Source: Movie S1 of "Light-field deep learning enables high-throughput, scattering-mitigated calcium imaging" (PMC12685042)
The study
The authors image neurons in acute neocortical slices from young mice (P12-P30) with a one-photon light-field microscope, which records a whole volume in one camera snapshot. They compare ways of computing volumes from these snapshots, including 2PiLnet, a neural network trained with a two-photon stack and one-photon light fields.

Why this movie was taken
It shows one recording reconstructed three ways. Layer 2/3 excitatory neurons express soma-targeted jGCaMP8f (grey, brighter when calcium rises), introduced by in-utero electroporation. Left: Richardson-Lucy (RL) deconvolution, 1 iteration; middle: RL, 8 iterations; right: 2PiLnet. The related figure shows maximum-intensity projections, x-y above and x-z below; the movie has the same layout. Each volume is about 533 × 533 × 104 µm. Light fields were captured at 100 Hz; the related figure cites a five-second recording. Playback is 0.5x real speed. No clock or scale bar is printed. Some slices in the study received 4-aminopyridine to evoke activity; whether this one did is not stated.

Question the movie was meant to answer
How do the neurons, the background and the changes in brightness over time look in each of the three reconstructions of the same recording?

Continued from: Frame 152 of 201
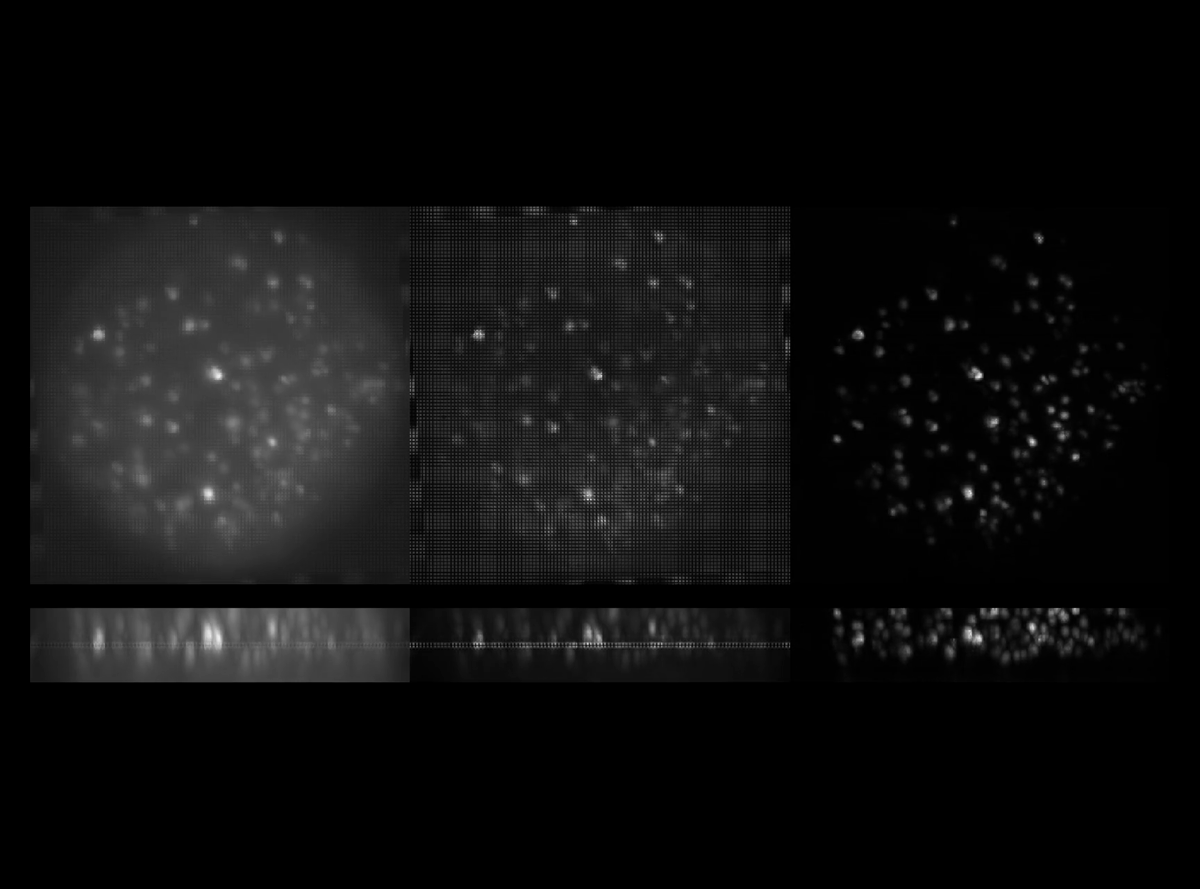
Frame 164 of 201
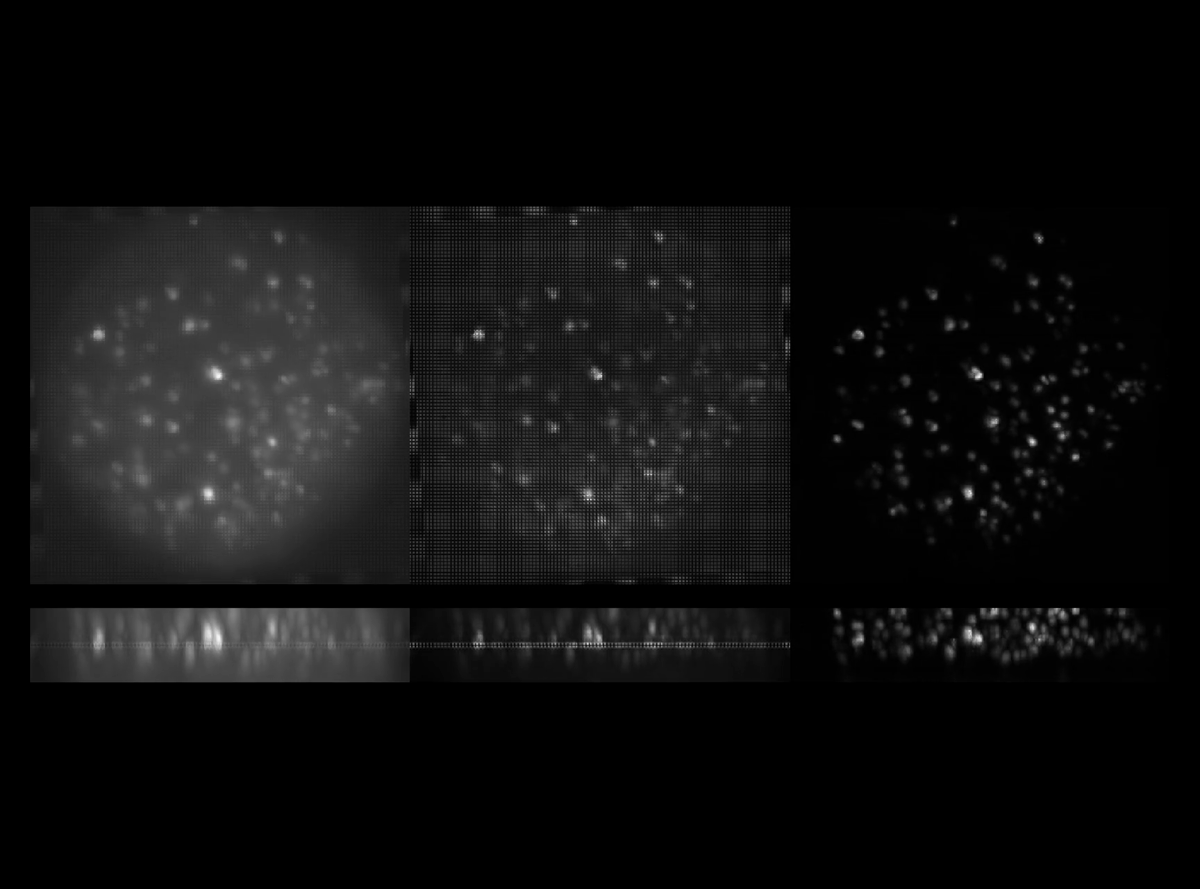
Several neurons fire in this interval. The lower-margin soma, dark since it cleared its opening load, flashes early and loses most of its gain before the end; in 2PiLnet it rises from near-darkness. In the last two or three frames the fourth neuron, back from its dim baseline, brightens abruptly. If the movie spans five seconds, that rise takes about 50 ms so far, which again suggests near-synchronous calcium entry from one spike or a tight burst. Roughly 3.3 s separate its two transients, so it fires far less often than the middle neuron.

The middle neuron fades a little and then rises again, keeping its spacing of about 0.65 s. Two more somata start to brighten as the fourth neuron does, one not far from the middle neuron and one at the margin of the dense side. They lie well apart, so this could be a loose synchronous input or coincidence.

The fourth neuron's rise matches in position in all three reconstructions and is proportionally largest in 2PiLnet. Most other somata hold steady, so no network-wide burst accompanies these events.

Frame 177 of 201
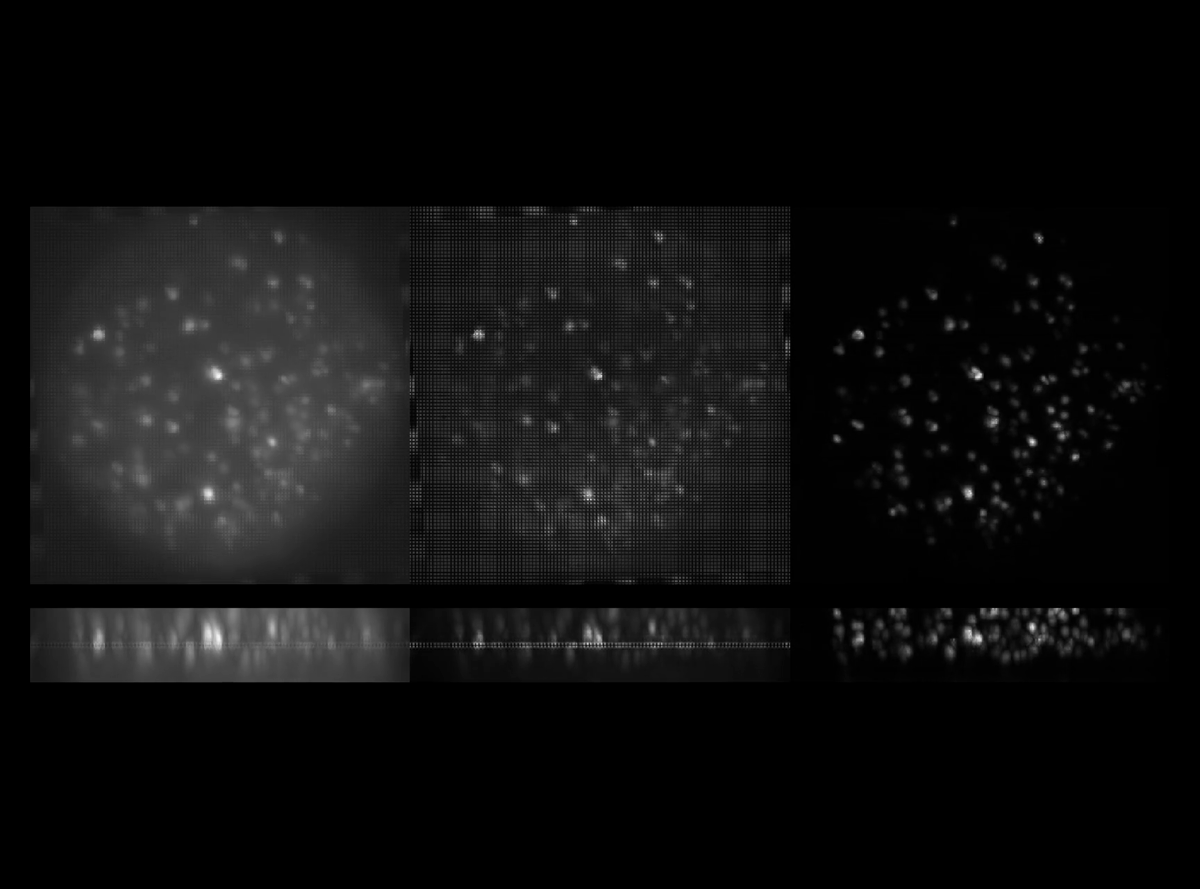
The fourth neuron reaches its peak and begins to recover. Calcium in its soma still climbs for a frame, holds briefly, then clearance takes over, and about two thirds of the gain is lost by the end. If the movie spans five seconds, half is gone in about 0.2 s, as in its first transient, which supports this being the same cell and one spike or a tight burst.

The two somata that started rising beside it in time behave differently. The one not far from the middle neuron keeps gaining calcium and holds it, probably through continued spiking. The one at the margin of the dense side peaks midway and then clears. As that soma brightens in 2PiLnet, a touching neighbour dims and then recovers, while both RL views show no dimming there. The network is therefore probably shifting light between close cells, and that dip should not be read as falling calcium.

The middle neuron stays at its high level with little change. The fourth neuron's quick recovery rules out a slow indicator as the general cause, but jGCaMP8f near its ceiling in that cell remains possible. Most other somata hold steady.

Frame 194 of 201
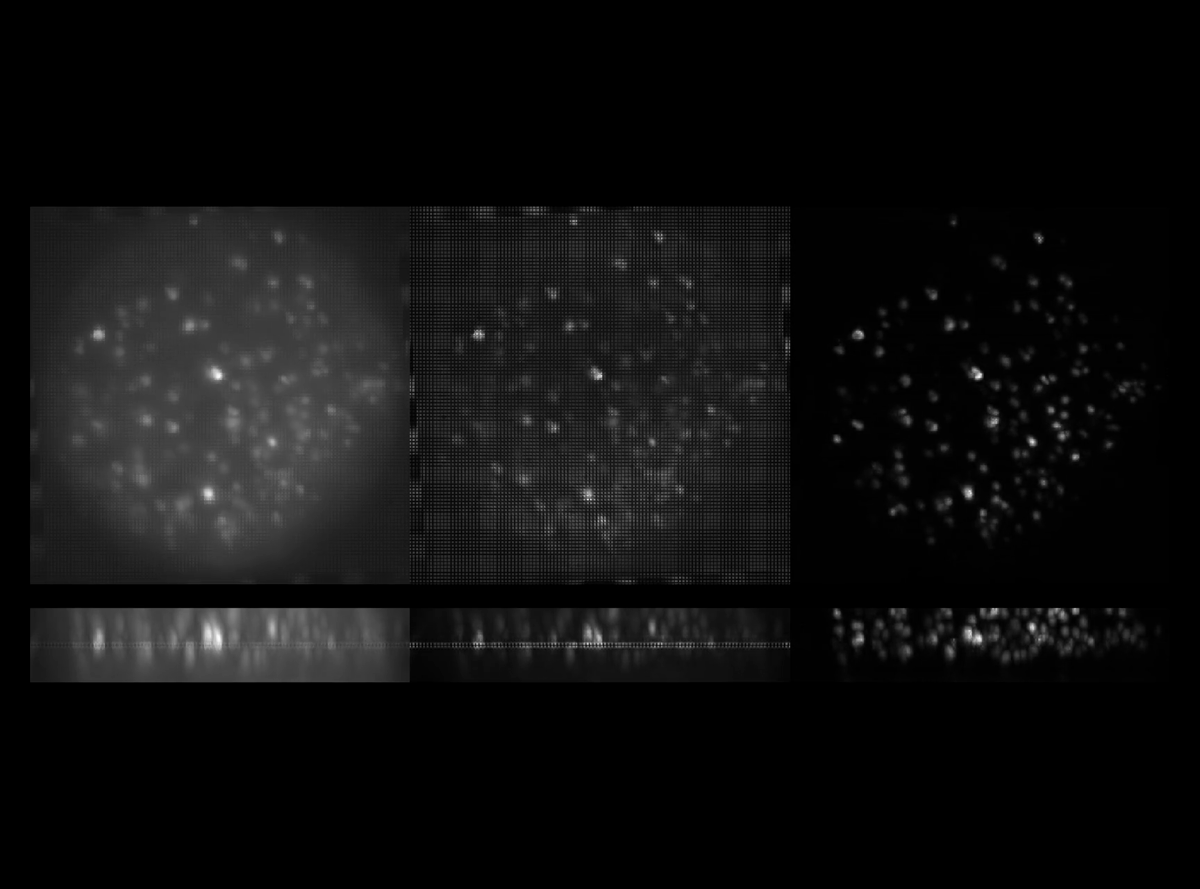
Several neurons fire again while the fourth neuron recovers. Midway, the cell beyond the middle neuron gives its third brief transient, the neuron near the bright edge soma its third, and the faint cell near the patch margin its second, all within about 0.1 s if the movie spans five seconds. The neuron across the patch, which had cleared its early load, rises again near the end, and a soma below the brightest one, dark until now, lights up in the last frame. These cells lie far apart and many others stay steady, so a shared input is possible but not shown.

The fourth neuron loses the last of its tail and sits near its dim baseline. Extrusion has probably removed what one spike or a tight burst brought in. The soma on the far side of the side-by-side pair is losing the calcium it gained slowly, and the one near the middle neuron keeps its own raised.

The middle neuron holds its calcium high without the dips seen before, and its soma is now at least as bright as the former brightest one. Faster spiking that blends together, slowed clearance or jGCaMP8f near saturation could each explain this, and the movie cannot separate them.

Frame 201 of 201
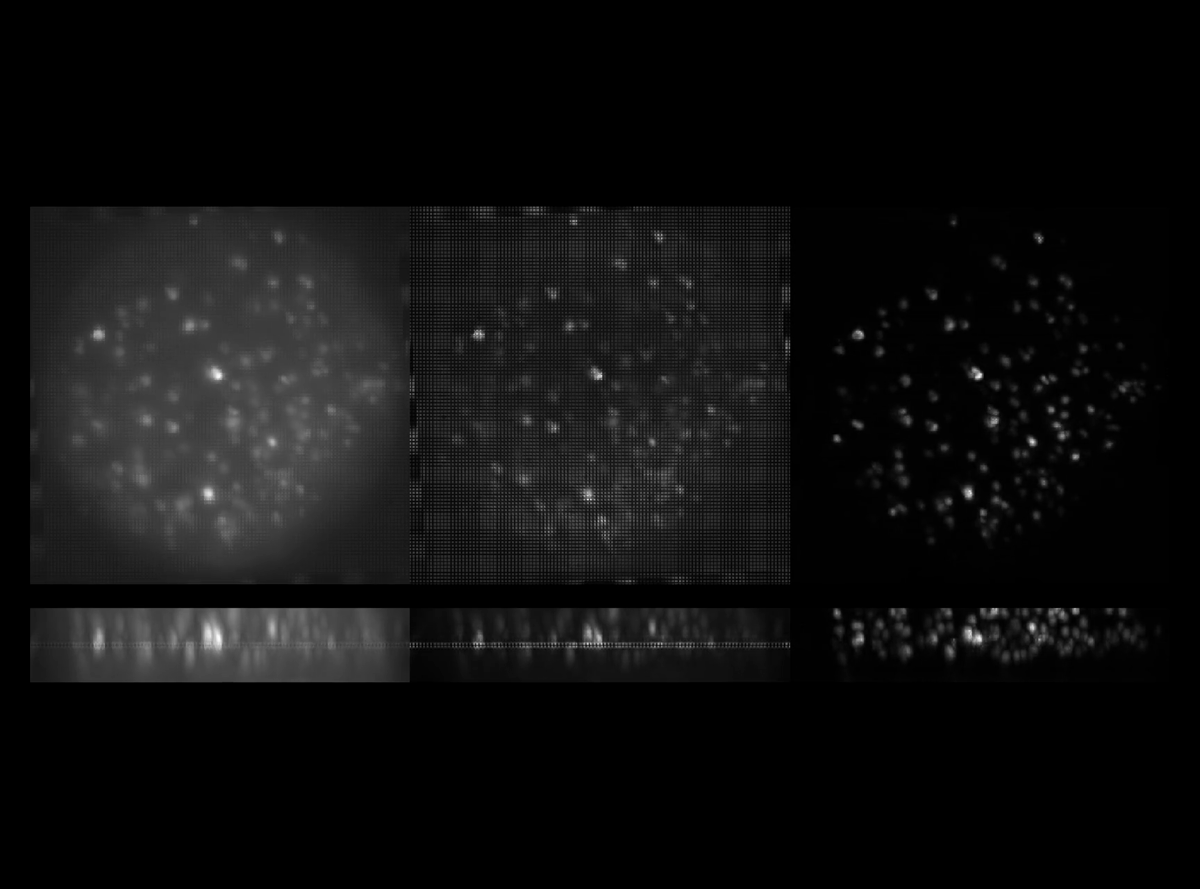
The recording ends with activity still under way. The soma below the brightest one, which had just lit up, reaches its peak within a frame or two and then starts to clear, in all three reconstructions. It had shown no earlier transient, so a steady, dim soma is not necessarily a silent neuron. The neuron across the patch and the one near the middle neuron lose a little calcium, while the fourth neuron stays near its dim baseline.

The middle neuron keeps its calcium high to the last frame. Its earlier falls show that it can clear calcium between bursts, so closely spaced spikes, slowed extrusion or an indicator near its ceiling could hold this final level.

Across the movie, about twenty somata changed brightness, mostly at different times, while most of the visible neurons held steady and no network-wide burst occurred. The transients fell at matching positions in all three reconstructions. 2PiLnet gave the largest change relative to baseline because its background is nearly black, but its steady somata also flickered more from frame to frame.

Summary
Layer 2/3 excitatory neurons admit calcium when they spike, and jGCaMP8f reports its rise and clearance in each soma. Soma targeting and sparse labelling keep the cell bodies separable. Times assume 201 frames span five seconds.

About twenty somata changed, out of some 80 to 100 visible, and new transients continued to the end. A soma in a touching pair and one at the lower margin cleared calcium from the start; the latter fired again near 3.8 s. The middle neuron rose about seven times, every 0.5 to 0.7 s (near 0.4, 1.0, 1.65, 2.3, 2.8, 3.4 and 4.05 s), and the active soma of the side-by-side pair every 0.5 to 0.65 s; in both, transients added up to a high final level. The fourth neuron fired near 0.75 and 4.1 s, rising within about 50 ms and half-clearing in about 0.2 s. A faint neuron beside it rose near 1.6 s and cleared by about 2.9 s. No network-wide burst appeared.

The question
The movie answers this clearly for appearance and partly for activity. One RL iteration leaves neurons in haze and smears them along depth; eight iterations darken the background but add a lattice; 2PiLnet shows compact somata, mostly in one half of the depth range, on a nearly black background (all frames, including 1 and 201). Transients match in position and time course. Their displayed change relative to baseline had a median near 0.3 with one iteration, 0.4 with eight and 4 in 2PiLnet, where near-black baselines inflate it; the fourth neuron (frame 33) gained about 0.7, 1.2 and 8. Steady somata flickered least with one iteration and most in 2PiLnet. For RL, other slice work likewise found that more iterations raise both signal and noise (PMC8922050). Display scaling and compression are unknown, and without ground truth neither accuracy nor signal-to-noise can be ranked.

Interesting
1. Two neurons fire repeatedly at near-regular intervals, and their calcium climbs to a plateau. This could mean intrinsic rhythmic bursting, recurrent drive, slowed extrusion or an indicator near its ceiling late on. I am confident of the repeats but not their cause. Cell-attached recording with simultaneous imaging, then blockers of synaptic transmission, would separate intrinsic from network drive.

2. 2PiLnet can shift light between touching cells. As a soma at the margin of the dense side brightens (frame 170), its neighbour dims in 2PiLnet but not with RL. Conversely, the faint neuron beside the fourth one is a broad speckled patch with RL but one compact spot among unchanged somata in 2PiLnet (frame 76). I am confident of both observations; two-photon imaging of the same volume during activity would show which assignment is right.

3. The fourth neuron is nearly invisible between transients, and onsets in different cells coincide no more often than independent firing would predict. Labelled-cell counts could miss such neurons, and local coupling may be weak or subthreshold. I am sure of the dim baseline but less sure about coupling, since five seconds hold few events and unlabelled cells could matter. Single-cell stimulation with paired patch recordings would test coupling; a calcium-independent nuclear marker would count labelled cells.

